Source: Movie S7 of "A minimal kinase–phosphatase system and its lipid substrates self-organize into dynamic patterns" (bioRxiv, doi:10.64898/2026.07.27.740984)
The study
The authors put purified MavQ, a phosphatidylinositol (PI) 3-kinase, and SidP, a PI 3-phosphatase, on artificial supported lipid bilayers on glass, add ATP, and film where the proteins go on the membrane. No cells are present.

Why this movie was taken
It varies lipid substrate and enzyme supply together. It is a grid of 12 confocal panels: columns are 0.5, 1, 5 and 10% PI in the starting membrane (the rest DOPC, plus 0.01% ATTO 647N PE); rows are 10, 20 and 50 nM MavQ in solution. SidP is always in 50-fold molar excess over MavQ. Orange shows MavQ (25% of it mEGFP-tagged); SidP and lipids are not shown. ATP was added before imaging. Brightness and contrast are not comparable between panels. The printed clock runs from 0 to 180 min, over 91 frames (about 2 min apart). Scale bar 50 µm.

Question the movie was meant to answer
How does the distribution of MavQ on the membrane over time depend on the PI content of the membrane and the MavQ concentration in solution?

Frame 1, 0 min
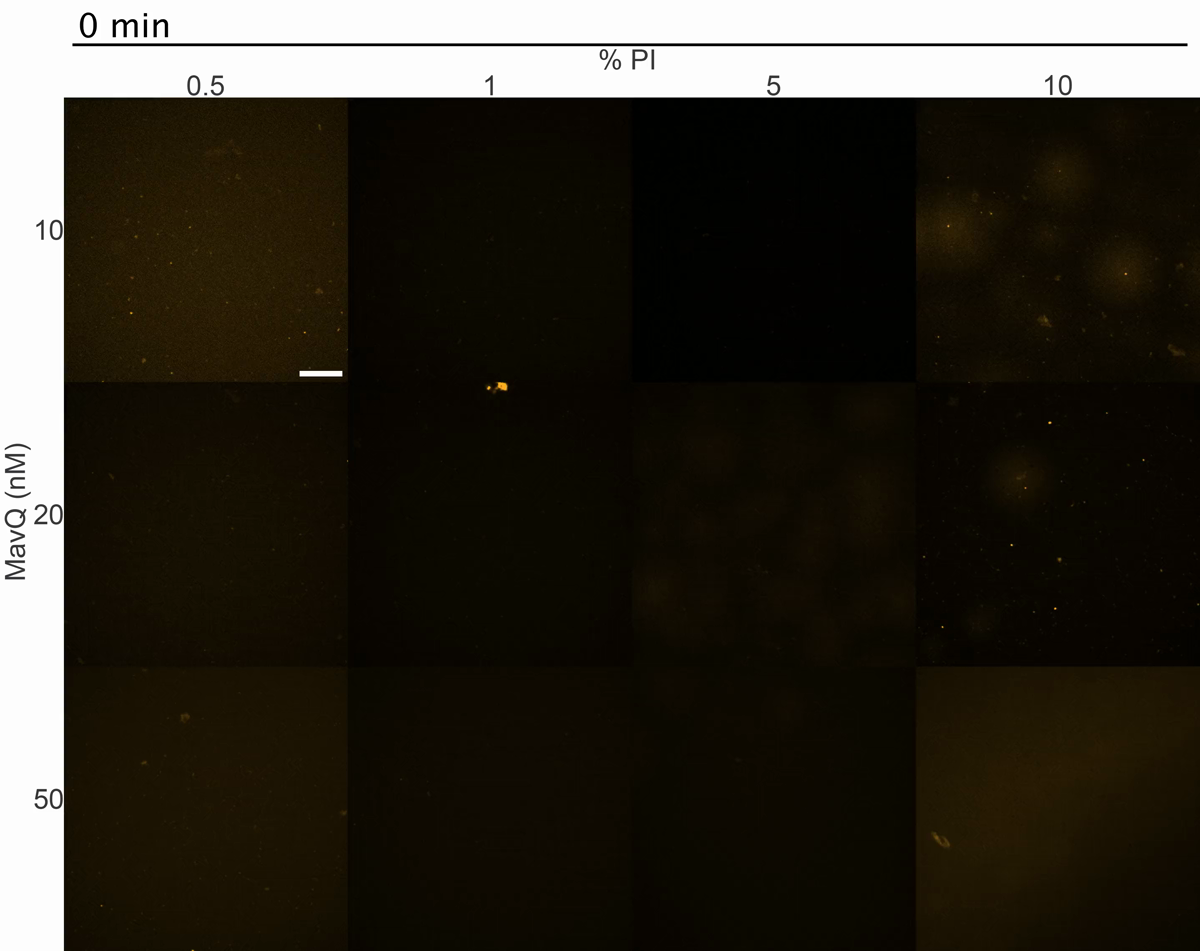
MavQ and SidP work as an opposing enzyme pair on a fluid lipid bilayer. MavQ uses ATP to phosphorylate PI to PI3P, and SidP removes that phosphate and restores PI, so the lipid can cycle for as long as ATP lasts. Earlier work on these effectors indicates that MavQ binds its own product, so bound kinase recruits more kinase, while SidP associates with MavQ and supplies delayed inhibition. Such a loop can in principle produce fronts, waves or oscillations. The grid tests how much PI and MavQ it needs: PI limits how much PI3P can form, and MavQ supply limits how fast recruitment can spread, with the SidP:MavQ ratio held fixed.

At the start, most membranes hold no organised MavQ; a featureless signal may be loosely bound or dissolved protein. At 10% PI with 10 or 20 nM MavQ, however, MavQ already forms diffuse round patches tens of micrometres wide, some centred on a bright speck, with fainter patches at 5% PI and 20 nM. These are probably early foci where PI3P production has outrun SidP, although out-of-focus aggregates could look similar. At 10% PI and 50 nM there is only a broad gradient. The scattered specks and the bright clump at 1% PI are probably aggregates or membrane defects.

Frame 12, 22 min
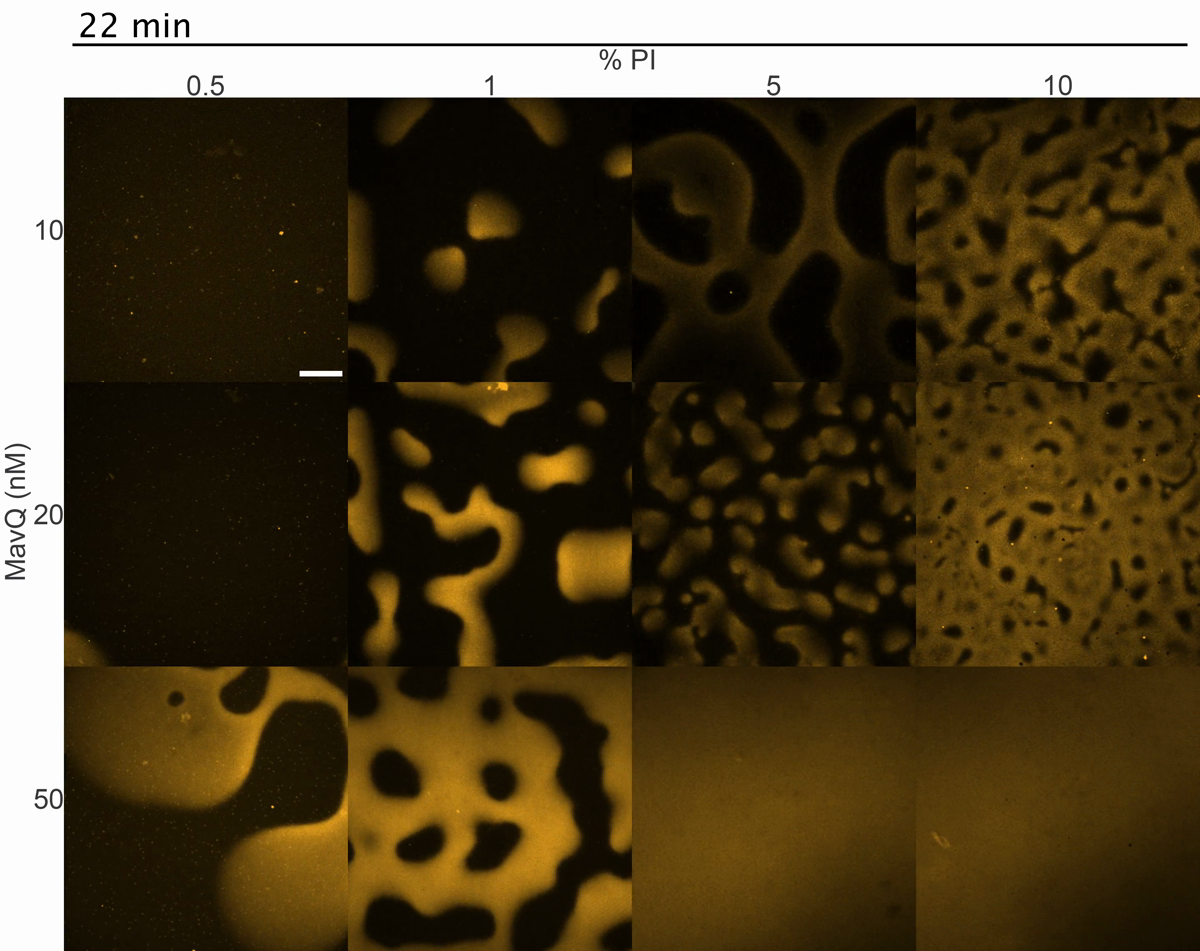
MavQ recruitment has become self-amplifying, and PI content and enzyme supply jointly set the pattern. At 10% PI the first patches were transient pulses, not aggregates: at 10 and 20 nM they had become spreading MavQ with cleared, bright-rimmed centres by 2 min, and at 10 nM MavQ had left the membrane by 4 min before returning. At 5% PI and 50 nM, a sheet at 2 min likewise broke into discs by 4 min. At 1% PI, MavQ foci spread into sheets by 6 min, then give way to islands (10 nM), bands (20 nM) or a perforated network (50 nM). This overshoot and retreat fits PI3P-driven recruitment followed by delayed SidP inhibition. At 5% PI and 10 nM, a late focus clears from its centre by 10 min and MavQ returns inside the ring by 14 min.

At 50 nM, labyrinths fill in through shrinking holes to near-uniform coverage, by 18 min at 10% PI and about 22 min at 5%; kinase recruitment probably outpaces removal everywhere. Lower MavQ leaves these membranes patterned, most coarsely at 5% PI and 10 nM. At 0.5% PI, 10 nM stays unorganised, while at 50 nM a MavQ front advances about 280 µm in 12 min (23 µm/min), with the first hole opening behind it by 20 min; at 20 nM a domain only now enters. Scarce substrate probably makes nucleation rare.

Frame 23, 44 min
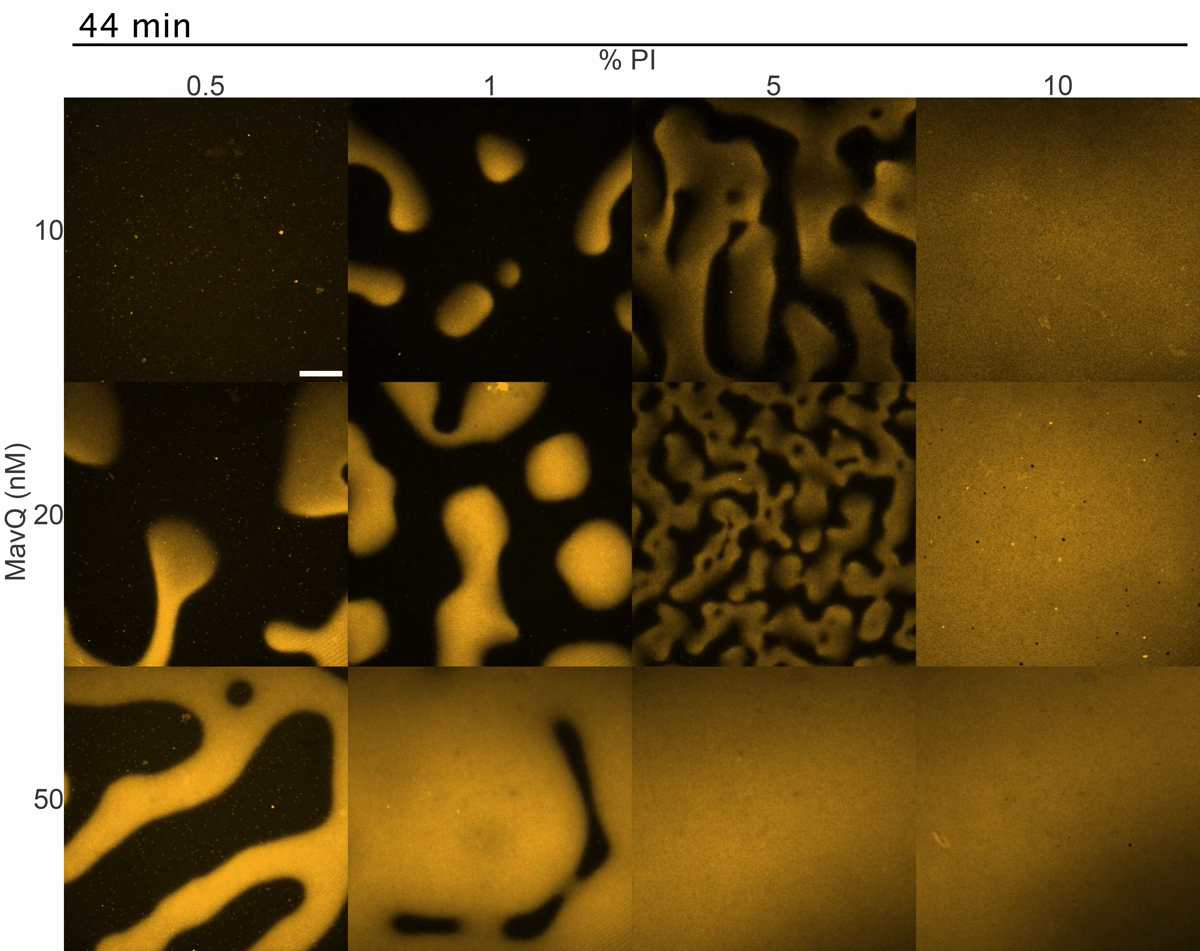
MavQ patterns are now splitting into two fates: recruitment wins everywhere at high PI, and confined domains form at low PI. At 10% PI, MavQ-poor holes shrink until coverage is near-uniform, by about 32 min at 20 nM and just after 40 min at 10 nM. The patterning I noted there was therefore transient, and lower MavQ mainly delayed filling. Uniform MavQ need not mean that lipid cycling has stopped, and it is not yet a steady state: on the 5 and 10% PI membranes already filled at 50 nM, the MavQ signal climbs by roughly half.

At 0.5% PI and 50 nM, more holes open behind the fronts and merge from 24 min, and the stranded islands shrink away, leaving sharp-edged bands. This fits overshoot followed by delayed SidP inhibition. At 20 nM, a domain advances about 110 µm in 14 min (8 µm/min), its diffuse head trailing a neck, and further domains enter from other sides, while 10 nM stays unorganised.

At 1% PI, islands round up at 20 nM and holes close at 50 nM, probably because curved boundaries move inward. At 5% PI, 10 nM bands keep rearranging within minutes, whereas 20 nM islands link into a fine labyrinth.

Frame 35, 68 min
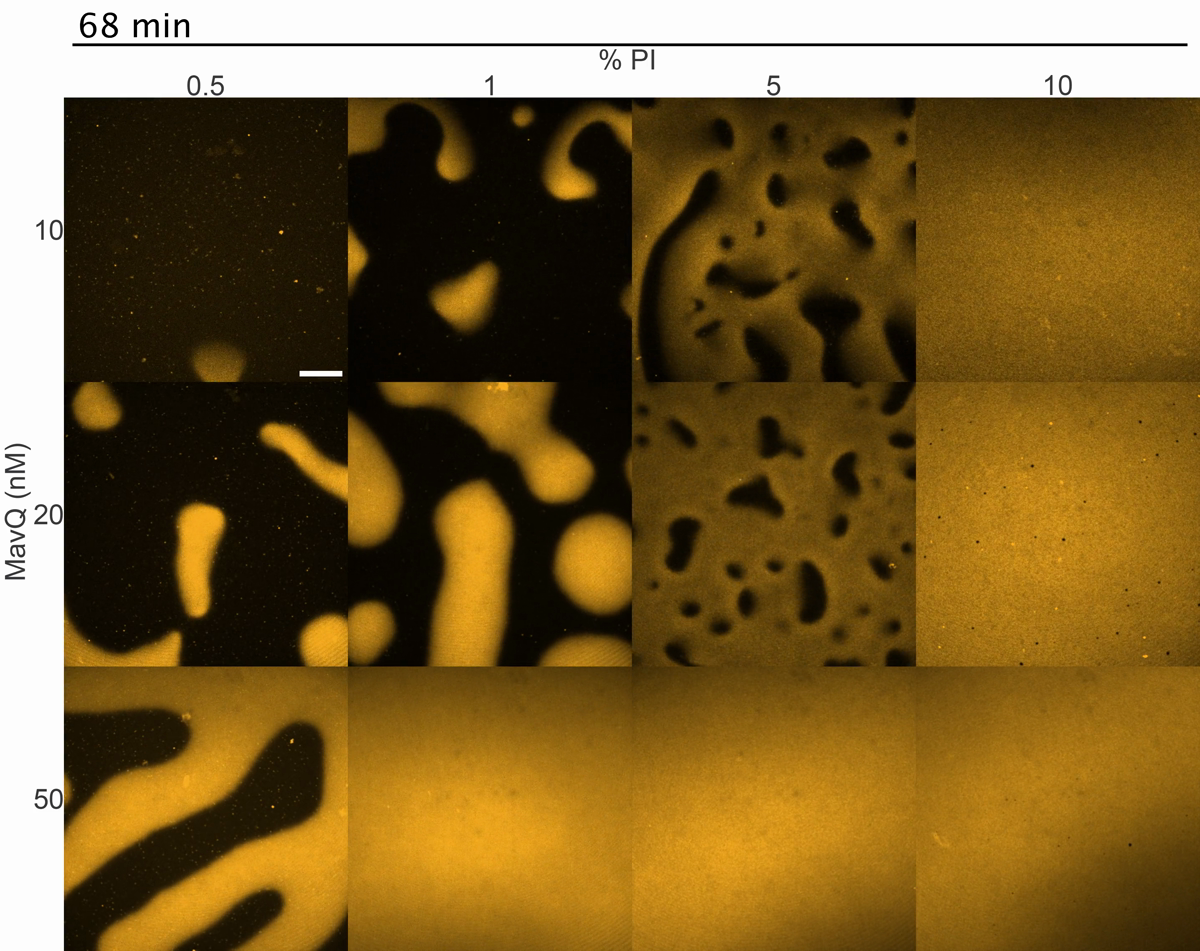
MavQ recruitment keeps closing gaps where PI or enzyme is plentiful, while scarce PI still confines it to domains. At 1% PI and 50 nM, the last MavQ-poor channels have broken into beads by 46 min and fill by about 60 min. At 5% PI, both the 10 nM bands and the 20 nM labyrinth become MavQ-rich sheets with isolated, shrinking holes, so these too look transient. On 10% PI membranes that have already filled, the MavQ signal still climbs by about a quarter, so binding is not yet saturated.

At 0.5% PI and 20 nM, the domain's advance slows and stalls by about 58 min. Its diffuse head narrows into a sharp-edged finger by 52 min and the neck severs by 68 min, while the neighbouring domain hollows into a thin strip; SidP has probably caught up behind the fronts. At 10 nM, a dim MavQ domain enters from 64 min, so the earlier lack of organisation reflected rare or distant nucleation, not an absolute block.

At 1% PI, 20 nM islands fuse. At 10 nM the smallest islands shrink away while larger ones repeatedly change shape within minutes without settling into discs, which suggests continuing opposed kinase and phosphatase activity. At 0.5% PI and 50 nM, the bands keep their layout but MavQ advances along their edges, so gaps shrink from about half to just over a third of the field.

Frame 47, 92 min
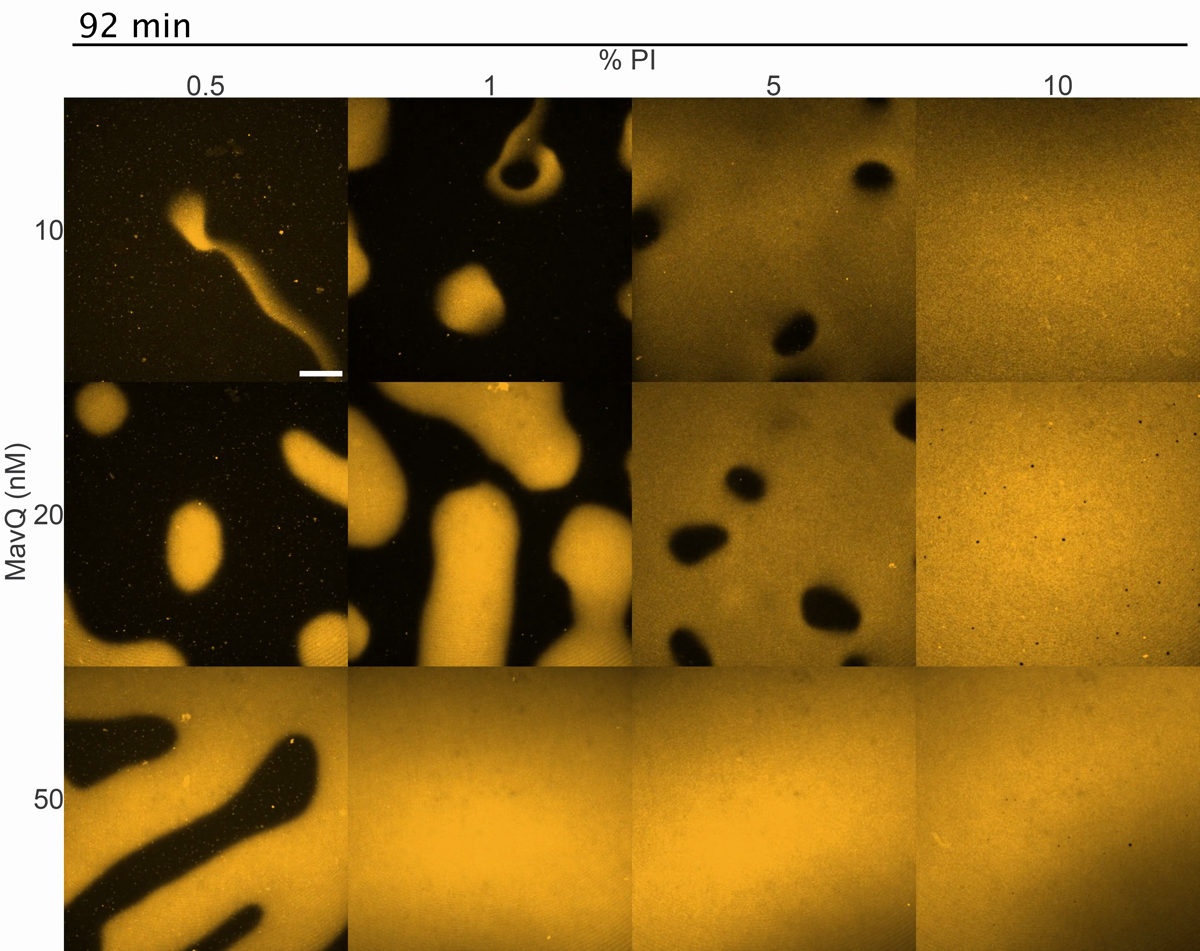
Two regimes now separate. At 20 nM MavQ, domains coarsen as if their edges had a line tension, probably because kinase and phosphatase nearly balance at the boundary. At 10 nM with low PI, recruitment still drives motion. At 0.5% PI and 10 nM, the new domain advances steadily about 185 µm in 24 min, its diffuse head trailing a narrow tail. Its 8 µm/min matches the earlier 20 nM front, so between these two, lower enzyme supply (SidP is lowered too) delayed arrival without slowing the front; the 50 nM front was about three times faster. SidP probably clears PI3P beside and behind the head. At 1% PI and 10 nM, a hook curls until it closes around a MavQ-poor hole, while weak diffuse lobes step clockwise around an island's rim, about a third of a turn in 14 min.

By contrast, 0.5% PI, 20 nM fingers shorten and thicken with little obvious area change; at 1%, neighbouring islands bridge. At 5% PI, small holes close while survivors round up, some without shrinking, perhaps after merging. At 0.5% PI and 50 nM, gaps narrow from 37 to 27% of the field. Filled membranes keep their even coverage but not a fixed density: their MavQ signal still rises, by about a sixth at 10% PI with 10 and 20 nM.

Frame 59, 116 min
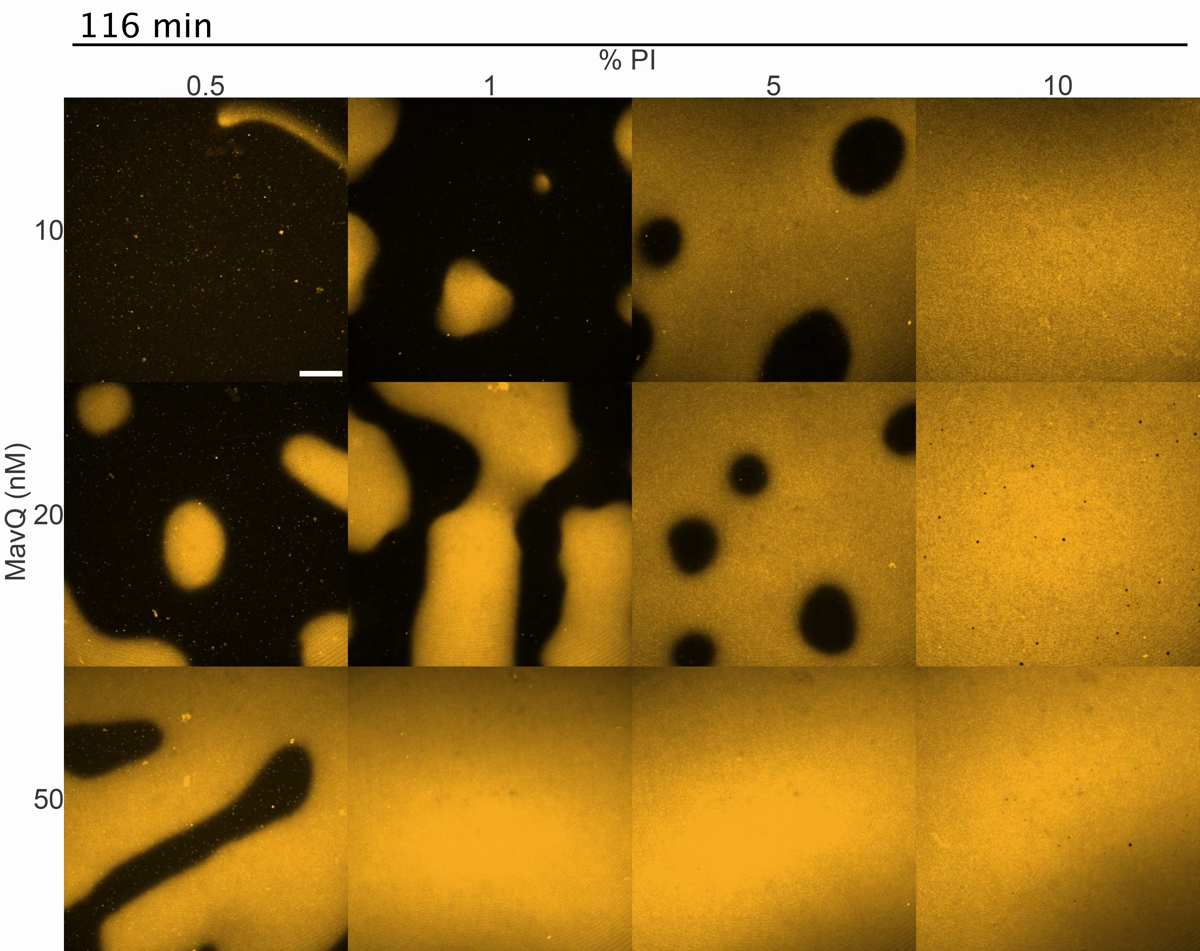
At low enzyme supply, MavQ is now being redistributed between domains more than lost from the membrane. At 0.5% PI and 10 nM, the advancing domain loses its diffuse head by about 100 min and becomes a narrow, blunt-tipped strip that slides sideways toward the field's edge, repeating the 20 nM stall later. At 1% PI and 10 nM, the hooked domain reopens its ring by 94 min, detaches, breaks into pieces at 102 min and shrinks to a speck. Meanwhile the larger island gains about a sixth in area, its lobes still turning clockwise, and the field's total MavQ signal stays level. Small or thin domains are probably easier for SidP to clear, and the freed MavQ may feed larger ones.

At 5% PI and 10 nM, an isolated hole widens from about 40 to 90 µm, so my picture of gaps steadily filling there was too simple. Yet the remaining MavQ-rich sheet brightens by about a sixth and the total signal does not fall, so MavQ seems to concentrate into a smaller area. Falling ATP alone would not readily explain that.

At 20 nM, the 5% PI holes round up and widen more slowly, the largest by about a quarter. At 1% PI, domain edges turn angular and a diffuse MavQ bridge joins two domains by 110 min, so recruitment can restart locally, beyond simple line-tension-like smoothing. At 50 nM and 0.5% PI, gaps still narrow.

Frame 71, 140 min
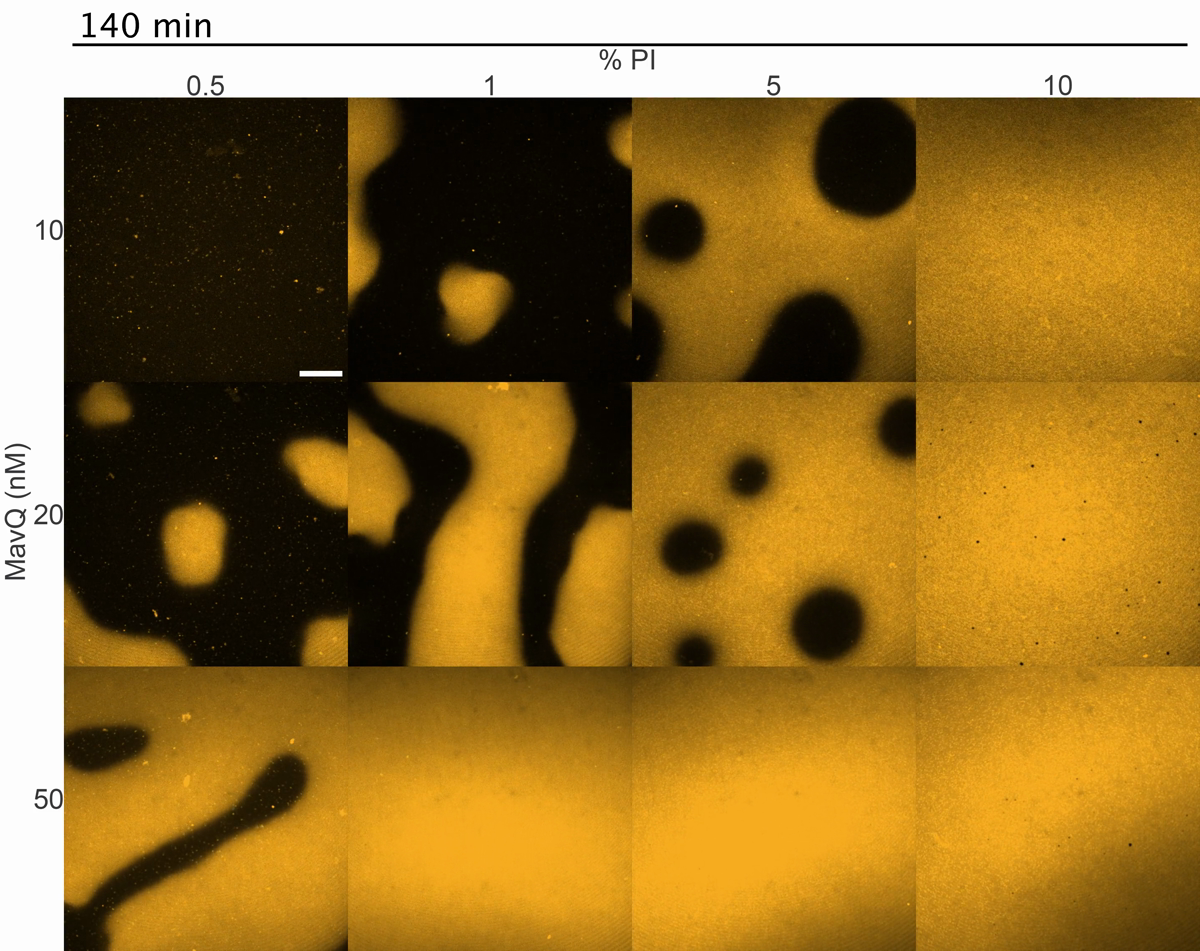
MavQ-rich and MavQ-poor states still compete at the domain edges, and the direction now depends mainly on enzyme supply. At 5% PI and 10 nM, MavQ-poor membrane grows from about 17 to 31% of the field: the largest hole widens by about half, to well over 100 µm, and smaller ones grow more slowly. The MavQ sheet again brightens by about a sixth while total signal holds, so MavQ is still condensing into less area rather than leaving. At 20 nM, larger holes widen slightly while the smallest interior hole does not, so edge curvature probably opposes clearance. At 0.5% PI and 50 nM, recruitment still narrows the gaps. This weakens falling ATP as a general explanation for retreat, since more kinase should use ATP faster.

At 0.5% PI and 10 nM, the thin strip leaves the field by 124 min. At 1% PI and 10 nM, the speck has gone by about 118 min. The larger island now keeps its size while its three lobes turn clockwise, so a similar outline recurs about every 14 min as one lobe replaces the next; recruitment and clearance are probably chasing each other round its rim. At 1% PI and 20 nM, the diffuse bridge consolidates into a continuous band, while at 0.5% islands turn angular, so edge activity persists. Filled membranes stay evenly coated, with only small further brightening.

